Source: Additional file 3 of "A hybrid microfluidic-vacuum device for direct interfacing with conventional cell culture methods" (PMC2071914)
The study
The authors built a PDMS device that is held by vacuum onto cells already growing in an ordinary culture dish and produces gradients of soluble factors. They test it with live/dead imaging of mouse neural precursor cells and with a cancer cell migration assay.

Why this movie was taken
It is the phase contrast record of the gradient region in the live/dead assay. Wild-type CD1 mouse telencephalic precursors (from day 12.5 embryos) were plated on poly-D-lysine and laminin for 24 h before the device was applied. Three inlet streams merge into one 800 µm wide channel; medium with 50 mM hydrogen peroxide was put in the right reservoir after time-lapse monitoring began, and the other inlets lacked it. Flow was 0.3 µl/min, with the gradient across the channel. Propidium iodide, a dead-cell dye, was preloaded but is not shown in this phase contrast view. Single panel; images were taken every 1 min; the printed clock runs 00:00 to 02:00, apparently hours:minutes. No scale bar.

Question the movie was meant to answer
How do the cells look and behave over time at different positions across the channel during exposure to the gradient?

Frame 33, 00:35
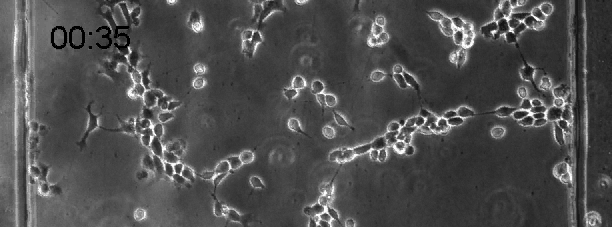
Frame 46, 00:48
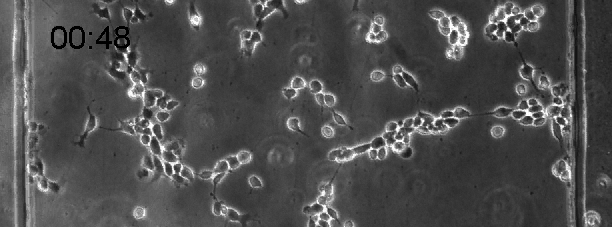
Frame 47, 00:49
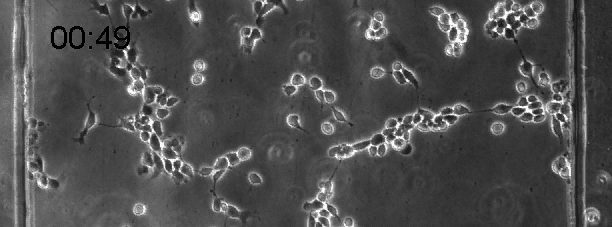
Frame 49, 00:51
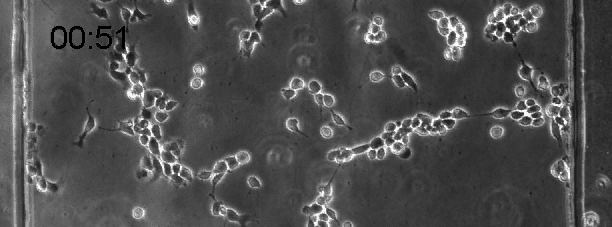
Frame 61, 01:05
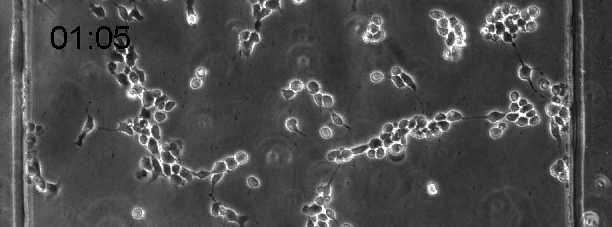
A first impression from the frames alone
The arrested chain appears to shorten along its length, stretching its thread and perhaps pulling the cluster off the wall group. Seen: between about 00:35 and 01:04 the source end of the chain draws back toward mid-channel by more than the field drift. The thread stays straight and looks somewhat longer, and the packed cluster moves in the same direction as a gap opens between it and the wall group. The notes explain the gap by cohesion within the cluster. Inference: a chain-wide contraction carried through the thread is another cause, so cells that no longer migrate could still exert force. ATP-depleted actomyosin locked in rigor, residual myosin activity, or rounding of each chain cell could supply the shortening. Transmitted contraction would let injured cells change the adhesion of neighbours one process length away.

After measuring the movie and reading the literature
Shortening cell chain may drag a tethered cluster
In one event (1 of 5 tethered pairs looked at), a chain of mouse neural precursors under peroxide shortened by about a tenth and a cluster joined to it by a thin process slid after it as a body, which fits a pull through the process but was not tested by cutting or inhibiting anything.

Neural precursors under peroxide draw in their processes and round up. Can such cells, strung in a chain, still pull a neighbour through one thin process? No cut or inhibitor can be applied to an old movie, so the mechanism stays untested, and the event occurs once. In the same field, 0 of 4 other tethered partners was dragged; their anchors hardly moved, so they test the idea only weakly.

The movement itself is real. After registration to both walls, the source end of the chain draws back 10 px, about 15 µm, between frames 33 and 73, and the tracked span falls 9%. It was shortening from the first frame, earlier than the first reader thought. All 3 tracked cluster cells follow by 8-13 px while the cluster narrows by only 1.3 px. Wall cells and a free cell beside the thread stay put, so this is not flow or drift.

The order mostly favours a pull: chain edge near frame 34, thread end near 40, cluster near side 45, far side 47. The cluster's top cell is an exception, moving by 41.5, and the end cell and thread cell tie. The thread lengthens until about frame 58, mostly before 46, then shortens as the gap opens, as a loaded tether would.

Near frame 101 the thread-bearing cell loses its halo and later takes up propidium iodide. Cluster and chain end step apart by 0.76 px in that frame, eight times the usual scatter, with a normal clock. A patch-based check finds a smaller step, swelling may contribute, and a later jump at frame 116 goes the other way. It hints at tension without proving it.

Several facts weaken a pure pull. The wall cell at the junction rounds over the same frames, so release and pull probably acted together. Compaction alone moved an edge cell of another cluster by 9.8 px, although its opposite edge moved inward, unlike here. After frame 58 the cluster outruns the chain. Five of 7 measured chain and cluster cells were PI-negative throughout; one was positive from the start.

The paper reports viability only; its Fig. 2D shows the start and end states without comment. Peroxide-driven, myosin IIA-dependent contraction of neural cells is known, as is dragging of clusters by neurite tension. What is left is one example that may join them, worth repeating with many tethered clusters, with and without blebbistatin.

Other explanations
1. Cluster cohesion alone. For: in the upper right cluster one edge cell moves -9.8 px by compaction, so the size of the shift is not special; three upper clusters shift centroid 2-4 px the same way. Against: there the opposite edge moves inward (+1.0), whereas here both edges and the thread cell move the same way by 8-9 px. 20% as sole cause; likely contributes.

2. Wall-cell rounding lets go of a cluster already under tension. For: timing. Explains the release, not the direction; compatible with the tether. About 50% as the trigger.

3. Thread or thread cell shortens by itself. Against as initiator: lengthening until about frame 58. For later: it shortens about 3 px afterwards. 15%.

4. Drift, flow or focus: not supported, walls and wall cells steady. 2%.

5. Floating cells landing at frames 53-58: movement starts earlier. 2%.

6. Rigor, myosin activity or passive rounding: not separable here.

7. The frame 101 step is swelling or changed optics of the dying cell rather than recoil. About 35% for part or all of it.

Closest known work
Nearest: PMC5348499 (opened at passages): peroxide-treated PC12 cells and neurons contract and retract neurites through myosin IIA/ROCK/caspase-3; blebbistatin reduces blebbing and preserves neurite length. Same: peroxide-driven contraction of neural cells. Differs: 100 µM for 12 h; the passages read report no pulling on neighbours.

PMC3222678 (opened at passages): straight neurite bundles between clusters taken as under tension, the stronger cluster dragging its neighbour. Same coupling; differs in using developing cultures without injury.

PMC3904852 (opened at passages): a cluster moves when neurite tension exceeds substrate adhesion. Same force balance; locust neurons over days.

PMC5187944 (abstract opening only): apoptotic cells influence neighbours, including by mechanical force.
PMC10511242 (abstract opening only): force passing between two epithelial cells.

Left as new: one example joining the first two, injury-driven shortening with a tethered cluster following.

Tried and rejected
- Other tethers as replicates: 0 of 4 partners dragged. Tether lengths, frames 33 to 73: 40.2 to 39.8, 44.9 to 46.1, 33.3 to 34.7, 47.5 to 46.8 px.
- Whole-cluster segmentation: this cluster's centroid 525.7 to 519.3 px, but the box clips its edges, so cell tracks were preferred; other clusters shift 0 to 4 px.
- Drift: removed. Duplicate frames: none.
- Jump at frames 55-56: the clock skips 00:57 to 01:00.
- Frames 116: a second jump with cluster and chain end both moving right (separation -0.44 px), which is not recoil and is unexplained.
- Halo-edge thread length fails after frame 100, when the thread cell loses its halo.
- Membrane death of the wall cell as the cause of the gap: its PI stays at background through frame 103.
- Texture area in Additional file 1 is coarse.
- Ten literature searches of titles and abstracts found no report of this exact event.

